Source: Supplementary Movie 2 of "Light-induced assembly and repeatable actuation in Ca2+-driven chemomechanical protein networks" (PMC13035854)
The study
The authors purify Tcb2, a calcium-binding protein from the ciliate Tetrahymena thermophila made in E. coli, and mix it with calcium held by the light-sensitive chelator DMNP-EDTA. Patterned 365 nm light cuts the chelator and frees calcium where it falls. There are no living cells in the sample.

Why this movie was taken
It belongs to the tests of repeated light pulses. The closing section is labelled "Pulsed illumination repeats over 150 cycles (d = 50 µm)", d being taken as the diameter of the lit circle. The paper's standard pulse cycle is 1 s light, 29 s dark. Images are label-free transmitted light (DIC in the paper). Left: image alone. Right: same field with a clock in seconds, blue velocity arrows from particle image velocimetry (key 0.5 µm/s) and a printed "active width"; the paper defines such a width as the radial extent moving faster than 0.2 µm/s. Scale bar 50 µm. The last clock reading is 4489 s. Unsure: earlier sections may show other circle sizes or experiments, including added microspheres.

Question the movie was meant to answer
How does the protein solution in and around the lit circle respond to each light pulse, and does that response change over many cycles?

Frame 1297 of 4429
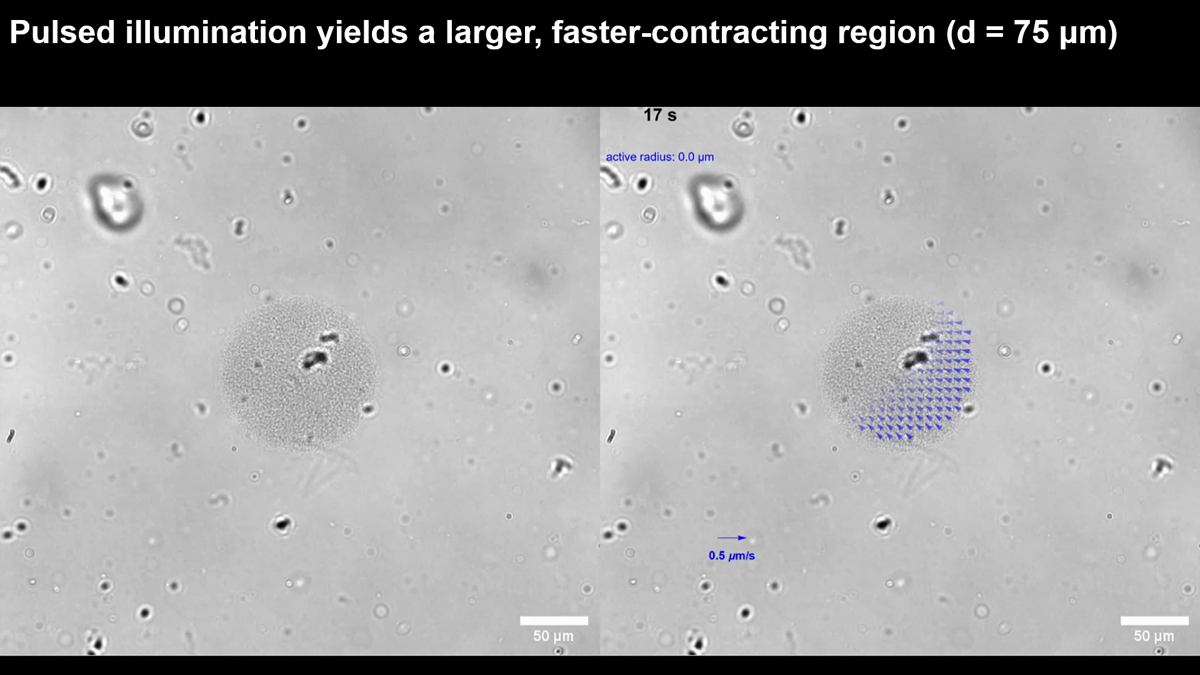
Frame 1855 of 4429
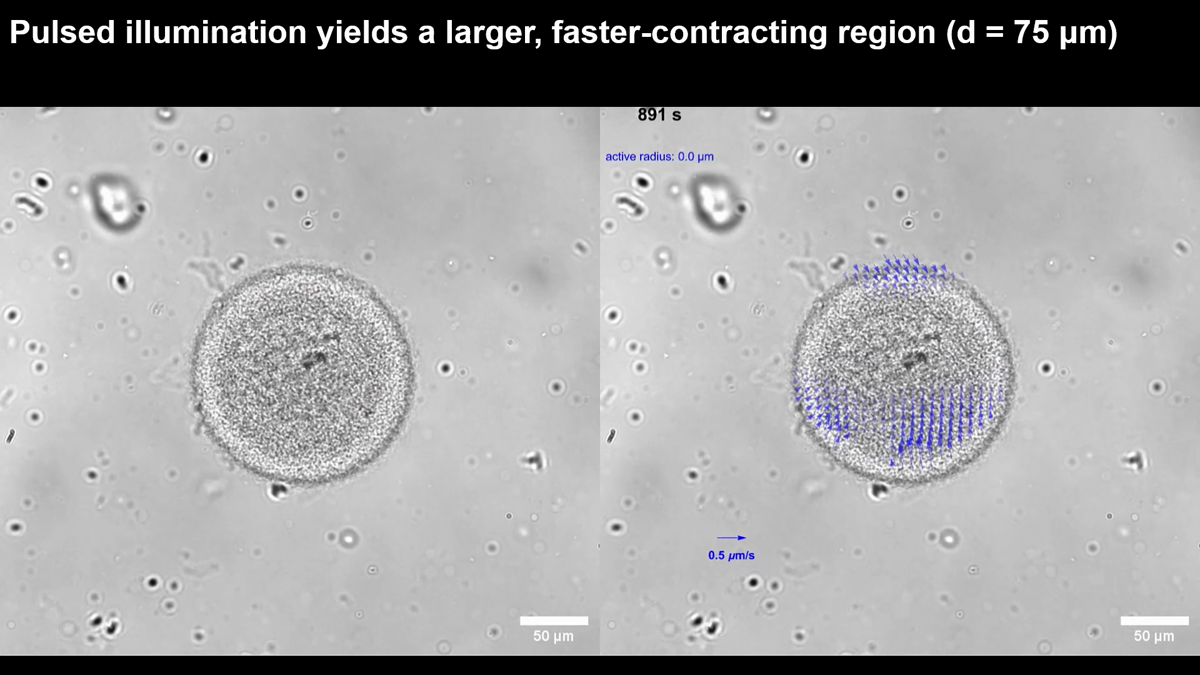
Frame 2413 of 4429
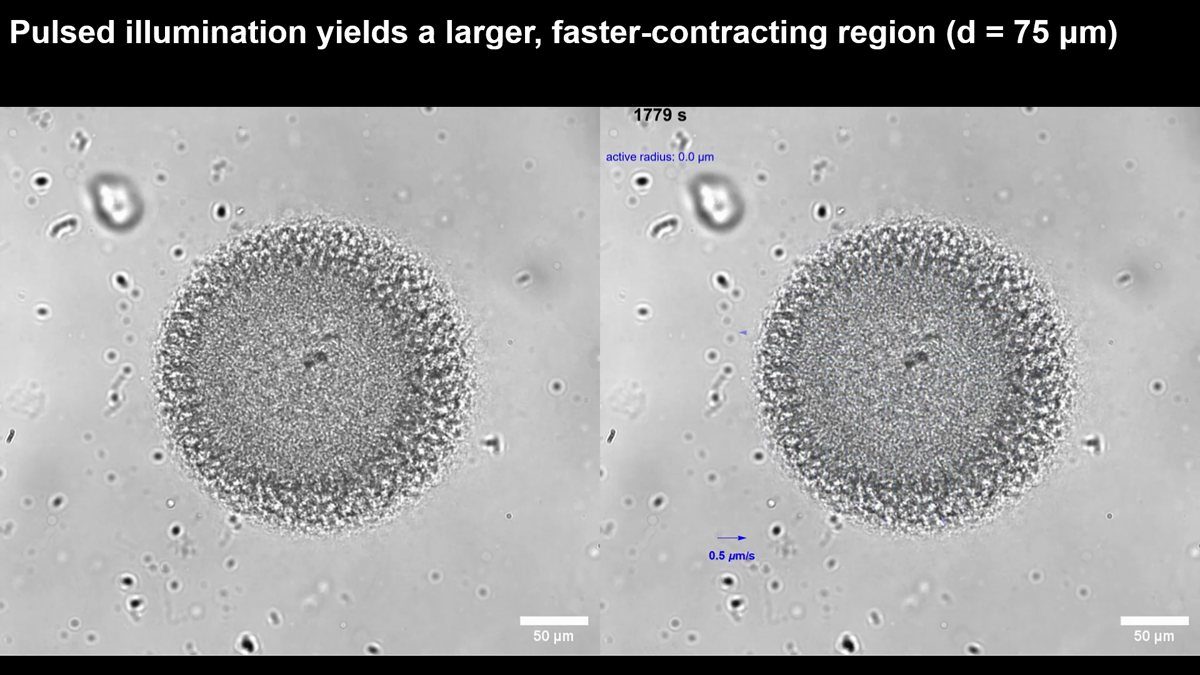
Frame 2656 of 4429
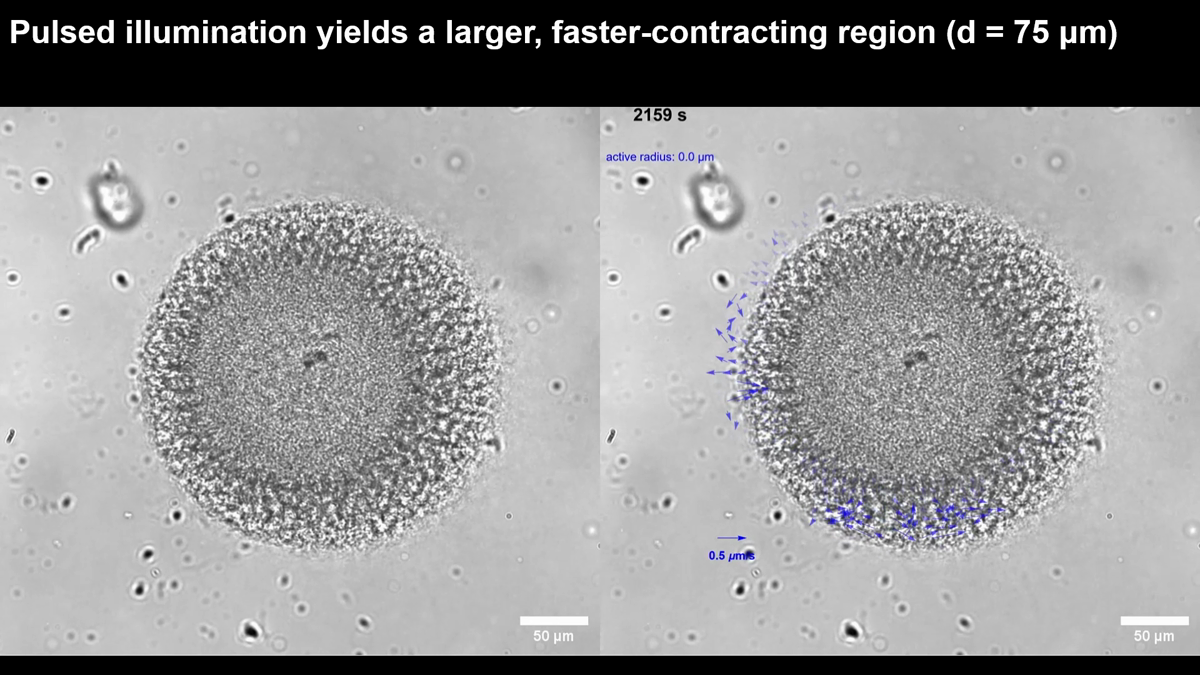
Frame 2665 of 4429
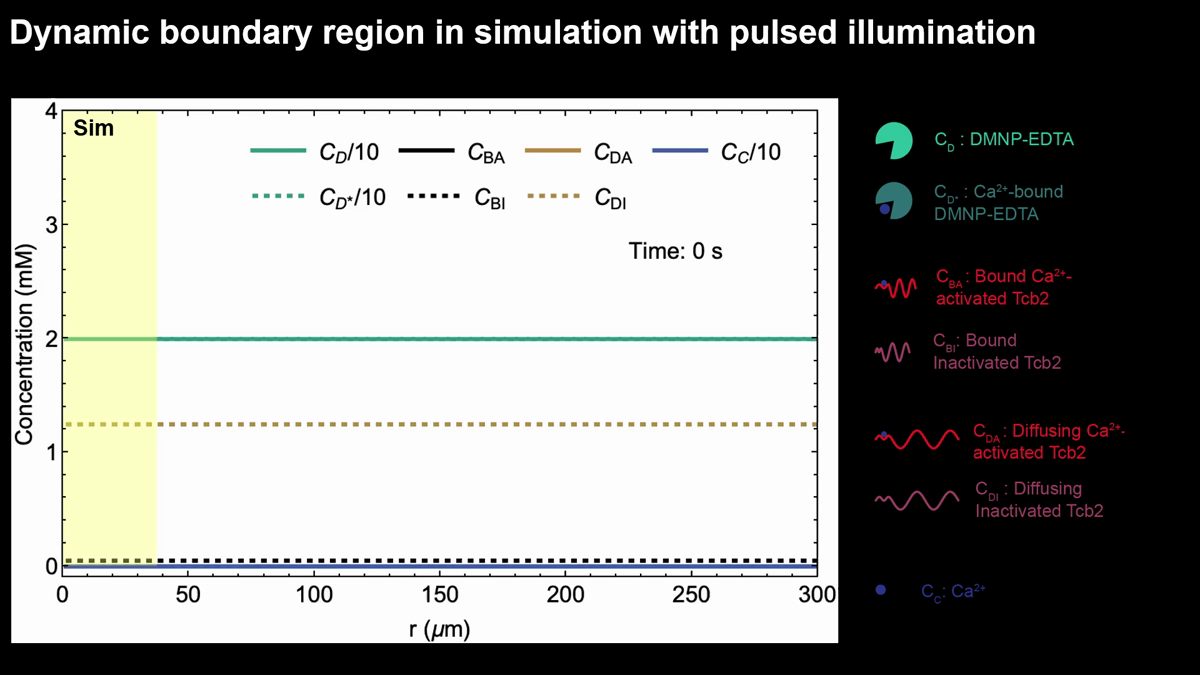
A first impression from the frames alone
Reversible assembly turns into lasting network after a lag that is much longer for the small circle. Seen: early discs vanish within a cycle in both samples. Lasting network begins near 300 s for the 75 µm circle. The 50 µm circle has only a loose patch at 1159–1269 s and a dense disc by 2531 s. The first lasting grains lie centrally. Inference: the solution keeps a memory of pulse number. Falling local chelator would make the lag depend on source size, because chelator diffuses back faster into a small zone. Surviving seeds or slow maturation of Tcb2 bonds are alternatives.

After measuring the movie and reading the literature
Repeated flashes leave lasting protein network, already reported
Each early flash makes a protein disc that dissolves before the next one, but after several flashes some network stays, and in one run per size (2 of 2 runs) the smaller lit circle needed about six times more flashes, a difference the paper itself already plots.

The cause is untested: no movie pauses the pulses, repeats a circle size, or measures chelator. What follows is one 75 um run and one 50 um run.

A flash frees calcium and the protein sets into a grainy disc. In the dark the chelator takes the calcium back and the disc dissolves. The first reader saw that after many flashes it no longer dissolves, and that the small circle takes far longer.

Both runs (2 of 2) show this. At 75 um, texture falls from 12.9 to 2.0 between 17 and 29 s; at 50 um from 14.7 to 0.9 between 319 and 369 s, the only early small disc my frames caught. Dark-phase texture then climbs, reaching half its plateau after 8 flashes in the large circle and 49 in the small. With identical regions it is 7 and 49; across regions and thresholds the ratio is five to nine. The rise is gradual, and earlier than the reader judged. The residue appears at the centre first in both. At 75 um, the share surviving the next 12-14 s rises with pulse number in phase-matched pairs, for example 0.06 to 0.84.

The paper has this. Its text says early networks mostly dissolve before a persistent one forms. Figure S12a compares three circle sizes and Figure S15 shows the long runs; S14 agrees for 50 um. The SI says the smallest circle fails to nucleate, probably for lack of calcium. Its own 150-cycle run shows that in at least one case this is a delay.

Local chelator loss is plausible. Doubled free chelator stops nucleation even at 100 um, and the authors' model needs chelator breakdown for sustained growth. Three results count against it as a full account. The authors' model persists within about three pulses at every size. Without breakdown it still turns persistent, after about nine. My own post hoc sum over-predicts the small-circle lag, 53-218 pulses against 26-49 seen. Size itself may not be the cause: the 75 um trial in S12a shows no dissolving phase, while the 100 um trial does.

The nearest other paper opened finds a single-pulse boundary: 300-400 ms gives transient, over 500 ms lasting Tcb2 networks. What is left as new is pulse counts and centre-first order, small additions.

The scale bar is doubtful: the '75 um' overlay measures 122 um by it.

Verdict: observation confirmed, already in the source, mechanism partly supported, low interest.

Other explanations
1. Surviving seeds or slow nucleation (about 25%, may act together with the above). For: residue rises steeply from the earliest dark frames; authors blame simplified nucleation for under-predicting the size effect. Against: seeds alone do not obviously give strong size dependence. Untested: no rest period in any movie.
2. Sample or light-dose difference (about 25%). For: n = 1 per size; at 75 um the lag is 4-8 pulses in the movie but none in S12a, and in S12a 100 um needs about 4 pulses while 75 um needs none, so order by size fails there; light dose is not given for the runs. Against: S12a and S14b 50 um traces show no lasting network or clear contraction to 600 s; S15 orders all three sizes; first discs have similar contrast, 12.9 and 14.7.
3. Protein gathered inward by contraction, or bond maturation (about 4%). For: centre-first. Against: nothing isolates it.
4. Imaging artefact (about 1%). Against: stable background, continuous clock, same result with equal regions and two filters.

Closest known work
PMC13035854 (source; passages and figures opened): same phenomenon and same size comparison. Left over: pulse counts, ring-by-ring order, graded retention and the resupply argument.
PMC12661445 (J Biol Chem 2025, passages opened): Tcb2 with DMNP-EDTA and a 50 um lit circle. Single 300-400 ms pulses give transient networks, over 500 ms lasting ones; lower intensity delays formation. Same: a dose boundary between transient and lasting. Differs: single pulses, EGTA present; no accumulation over pulses or size comparison in the passages read.
Other searches gave nothing closer; none of those hits was opened.

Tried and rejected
Whole-disc standard deviation was dominated by debris at 75 um; replaced by a masked robust measure. Folding the 50 um run at exactly 30 s failed; 30.22 s fits. A sharp switch was rejected; the rise is gradual. Unmatched retention pairs were dropped for phase-matched ones. Different region sizes and filters do not remove the gap. The diffusion sum is not a fit: it over-predicts. A small off-centre shift of early residue was not interpreted because the debris mask biases it. Movies 1 and 3 have no usable comparison.

